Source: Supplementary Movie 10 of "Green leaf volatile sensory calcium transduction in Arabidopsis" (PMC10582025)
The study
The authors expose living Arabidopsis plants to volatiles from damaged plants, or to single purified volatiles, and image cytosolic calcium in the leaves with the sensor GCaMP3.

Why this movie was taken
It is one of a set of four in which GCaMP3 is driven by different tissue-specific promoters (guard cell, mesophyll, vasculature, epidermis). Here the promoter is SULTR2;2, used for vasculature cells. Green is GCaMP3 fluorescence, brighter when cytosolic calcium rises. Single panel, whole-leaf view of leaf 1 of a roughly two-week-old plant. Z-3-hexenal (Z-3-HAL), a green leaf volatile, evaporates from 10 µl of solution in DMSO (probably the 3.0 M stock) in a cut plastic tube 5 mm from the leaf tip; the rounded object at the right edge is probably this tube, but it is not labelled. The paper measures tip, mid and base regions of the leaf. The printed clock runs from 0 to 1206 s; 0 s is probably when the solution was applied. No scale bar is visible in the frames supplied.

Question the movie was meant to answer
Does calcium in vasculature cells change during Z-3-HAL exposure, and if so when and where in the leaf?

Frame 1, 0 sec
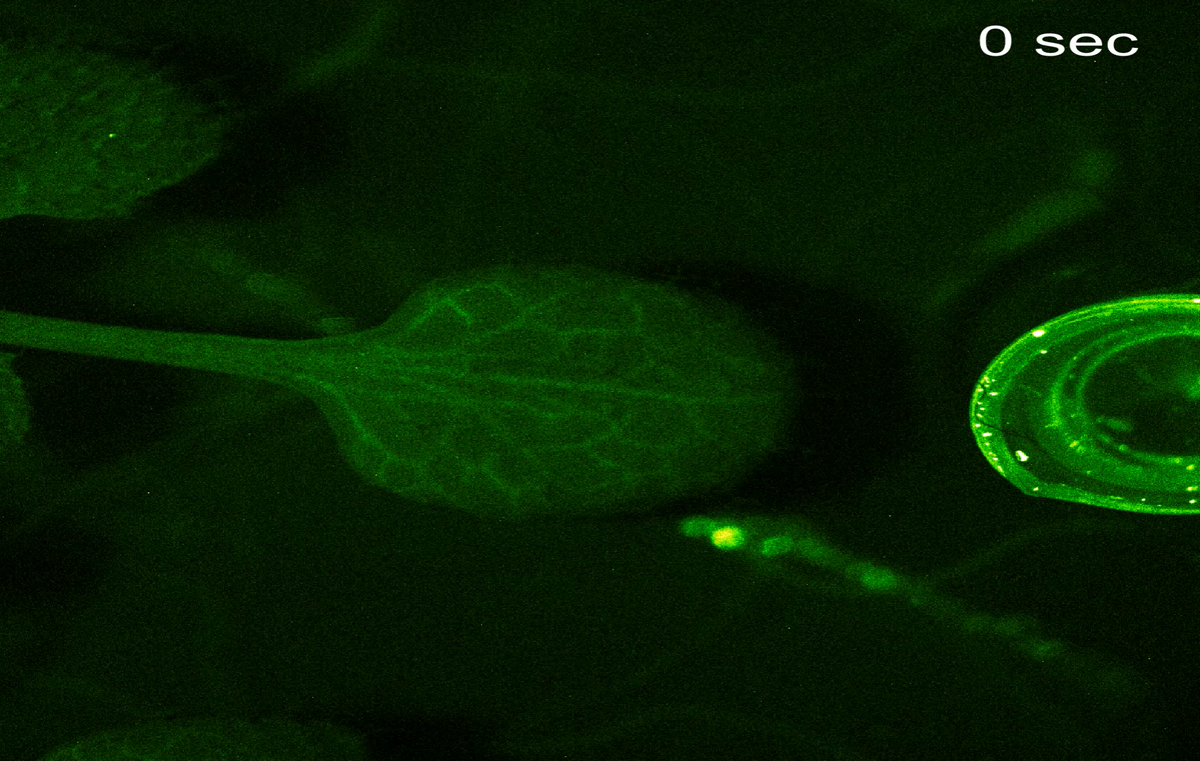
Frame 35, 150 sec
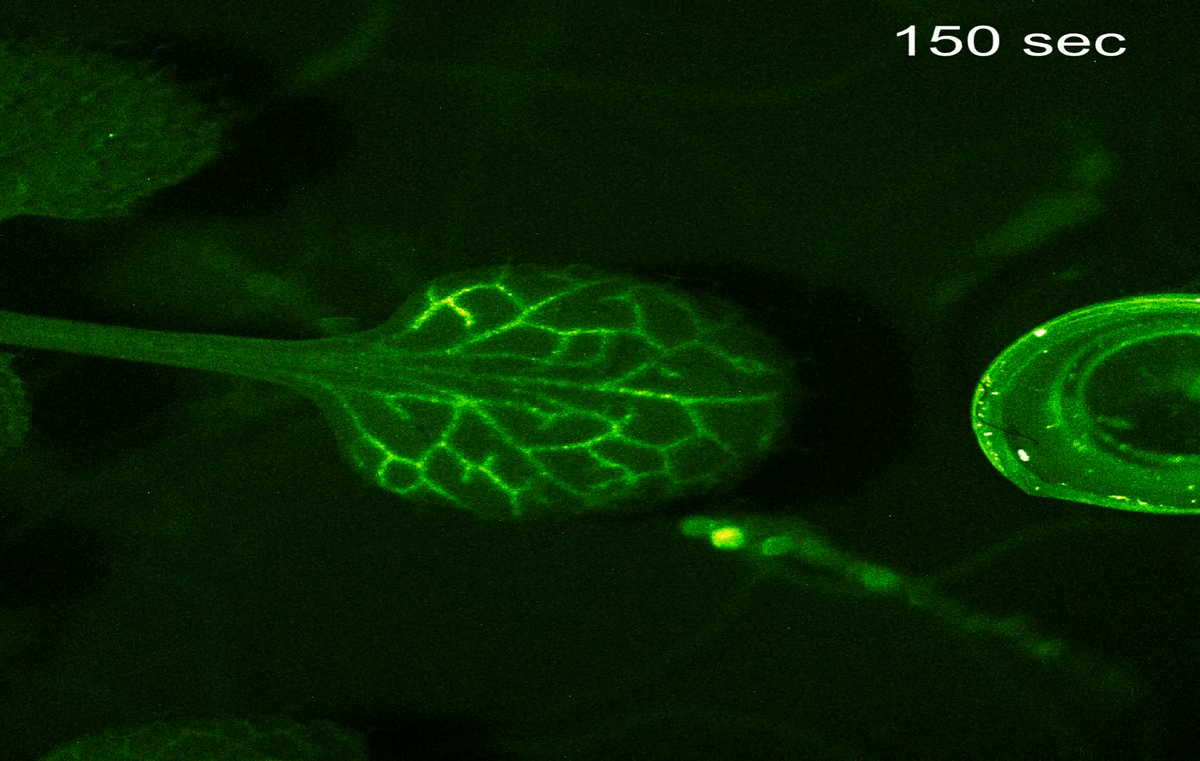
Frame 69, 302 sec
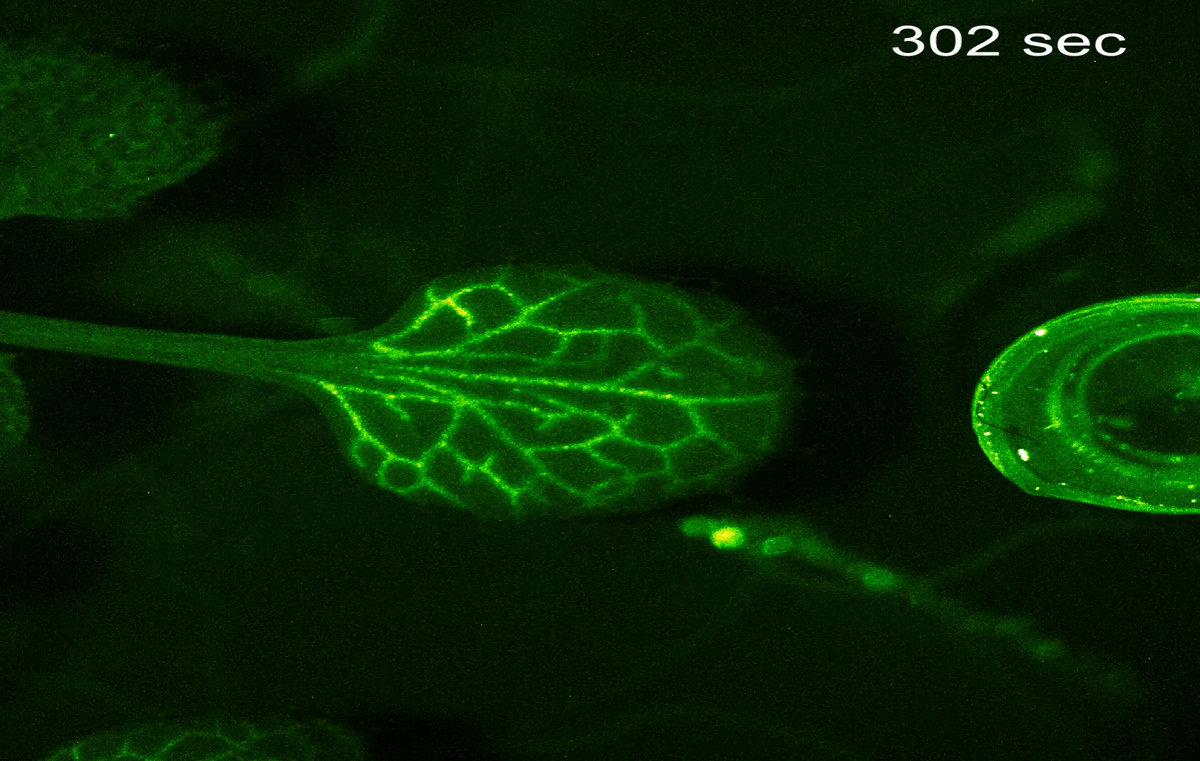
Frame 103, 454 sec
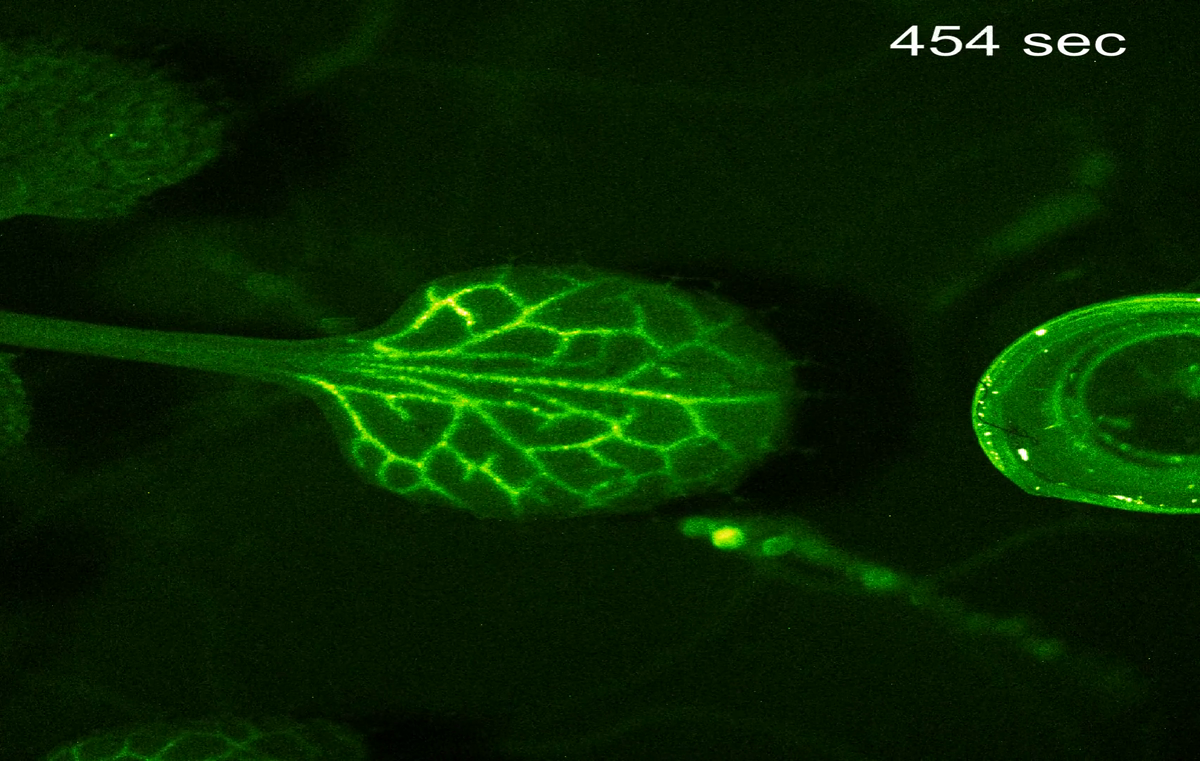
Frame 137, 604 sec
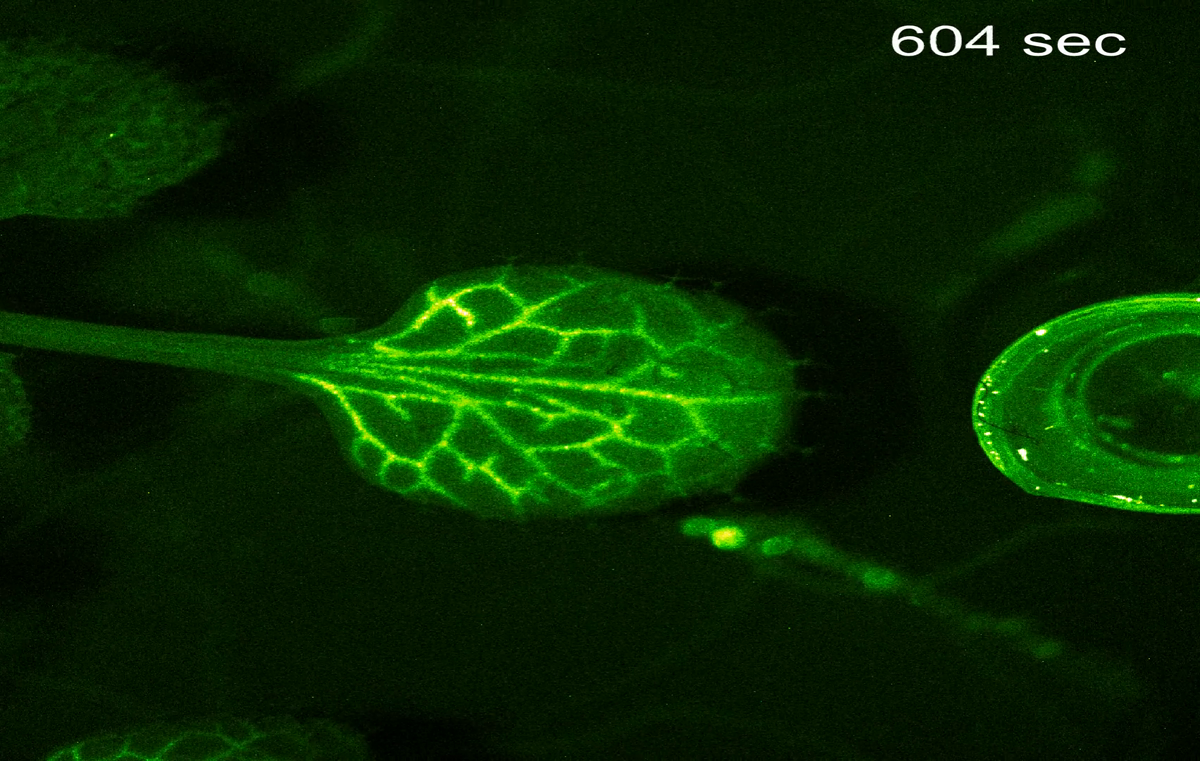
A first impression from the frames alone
Veins nearest the source respond first but seem to sustain the response least. Seen: fine distal veins, especially on the flank across the midrib from the beaded strand, are clear at about 100-130 s, dim by about 170-240 s, and remain weaker than the basal loops through 300-600 s. The basal loops climb above their first peak. The notes measured a loss of nearly half the gain in the finest tip veins against 15-30% elsewhere. If vapour dose is highest at the tip, a simple dose-response would predict the reverse. Inference: high dose may desensitise the entry pathway, deplete calcium stores, damage cells so sensor is lost or quenched, or acidify the cytosol (GFP-based sensors dim at low pH). Thinner veins may also hold less sensor, which would affect absolute brightness but not the fraction lost.

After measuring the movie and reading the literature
Outer leaf veins near the vapour fade most
In one leaf facing a wound-type vapour, 8 of 10 vein pieces along the outer edge of the near half were still below four fifths of their first calcium gain about five minutes later, while all 10 pieces just inside them had returned to at least nine tenths.

Two tests could not be run: the movies hold no second vasculature leaf, and the tube always faced the tip end. A third went against my first reading, as told below.

A leaf facing Z-3-hexenal lights up vein by vein from the tip. The first reader proposed that the veins nearest the source respond first and hold the response least, perhaps because the dose is too high.

The order is real: half-rise times fall towards the tip (rho -0.73). The weak hold is real after local background subtraction, but narrower than claimed. At 320-400 s, 8 of 10 outer distal vein pieces are below 0.8 of their first gain, against 0 of 10 just inside them, 1 of 8 at the basal margin and 1 of 11 at the mid margin. The end of the midrib, as close to the tube as any piece, recovers to 0.93. Both flanks behave alike. Vein width is stable.

Evidence against a strong version: without subtraction only 2 of 10 are below 0.8, although outer pieces still lag inner ones (0.88 against 1.35), and all 10 rise again. One inner piece mid-leaf fails to recover. Outer veins are therefore less sustained, not transient-only.

I first thought that outer veins simply peak earlier and have longer to fall before a common second rise. Measured at equal lags after each piece's own peak, the gap remains: 0.63 against 1.11 at 250 s. Timing is not the main cause.

The cause is untested. A different balance of early and late components, weaker late at the outer distal edge, fits what is seen. Exposure is a serious rival: tip and margin together predict the effect, and 35S leaves decline most near the source in Movies 5 and 7. Against it, inner distal veins recover, mesophyll margins in Movie 9 fade least near the tube, and the 3 M dose curve holds a plateau. Desensitisation, store loss, injury and acidification cannot be separated here.

The paper plots the tip leading then declining for 35S and mesophyll. For vasculature, its six-leaf midline average shows the tip pausing and then staying highest, which contradicts the finding as a statement about the tip and leaves outer veins unmeasured. Refractory and biphasic calcium responses are known. What remains new is the outer-inner split among distal veins, in one leaf.

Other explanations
1) High dose shuts the response down (desensitisation, empty stores, injury, quenching, acid cytosol), ~30%. For: tip and margin together predict it; basal (1/8) and mid (1/11) margins mostly recover, as an exposure gradient predicts; Movies 5 and 7 decline most near the source; Fig 3c tip falls lowest. Against: inner distal veins, about as near the tube, recover 10/10, and so does the midrib end; Fig 5a shows a plateau at 3 M to ~400 s and a partial fall at 0.25 M; Movie 9 fades least at the near margin. The sub-mechanisms were not tested and cannot be with this sensor.
2) Display scale, out-of-plane glow or background subtraction, ~20%. For: below-0.8 count drops from 8/10 to 2/10 without subtraction; inner veins' subtracted signal also falls after 600 s as areole glow rises. Against: marginal-inner difference persists raw (0.88 v 1.35) and grows with display correction (0.65 v 1.30); vein width stable.
3) Thin veins with little sensor, ~10%. For: rest brightness correlates with loss (rho -0.64) and, in corrected signal, first-peak size with recovery within the distal group (rho 0.53, P 0.015). Against: matched-amplitude pieces separate; edge distance is stronger (0.77-0.83).

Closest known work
PMC10582025 (source, opened): nearest. Same tip-first order, and the same early decline at the tip for 35S and mesophyll. Left as new: the split between outer and inner veins of the distal half, in one leaf. PMC13323021 (opened, passages): receiver leaves under natural volatiles lacking green leaf volatiles; calcium mainly in the midvein, extending to the tip; nothing on marginal veins in the passages read. PMC13164986 (opened, passages): review of refractory and biphasic calcium responses, mostly cultured cells given elicitors; not veins or vapour. PMC9586480 (opened by word search only; no relevant passage). PMC10286661 (abstract only): biphasic ATP calcium signature resolved in space in roots.

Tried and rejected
Lag account (longer time to fall before a simultaneous second rise): rejected as the main cause by the equal-lag test. Transient-only outer veins: contradicted by counts. One-flank asymmetry: not supported. Whole-block analysis of Movie 10: areole glow climbs to the end, so it cannot test veins. First-peak search limited to 200 s misread basal midrib pieces, replaced in a check. Basal marginal group of 13 in a check included pieces with no true first peak (ratio up to 5.06); a check restricts it to 8. Odd/even reproducibility was computed after smoothing and is not used. Movie 6 could not separate tip from source because little late decline occurs.

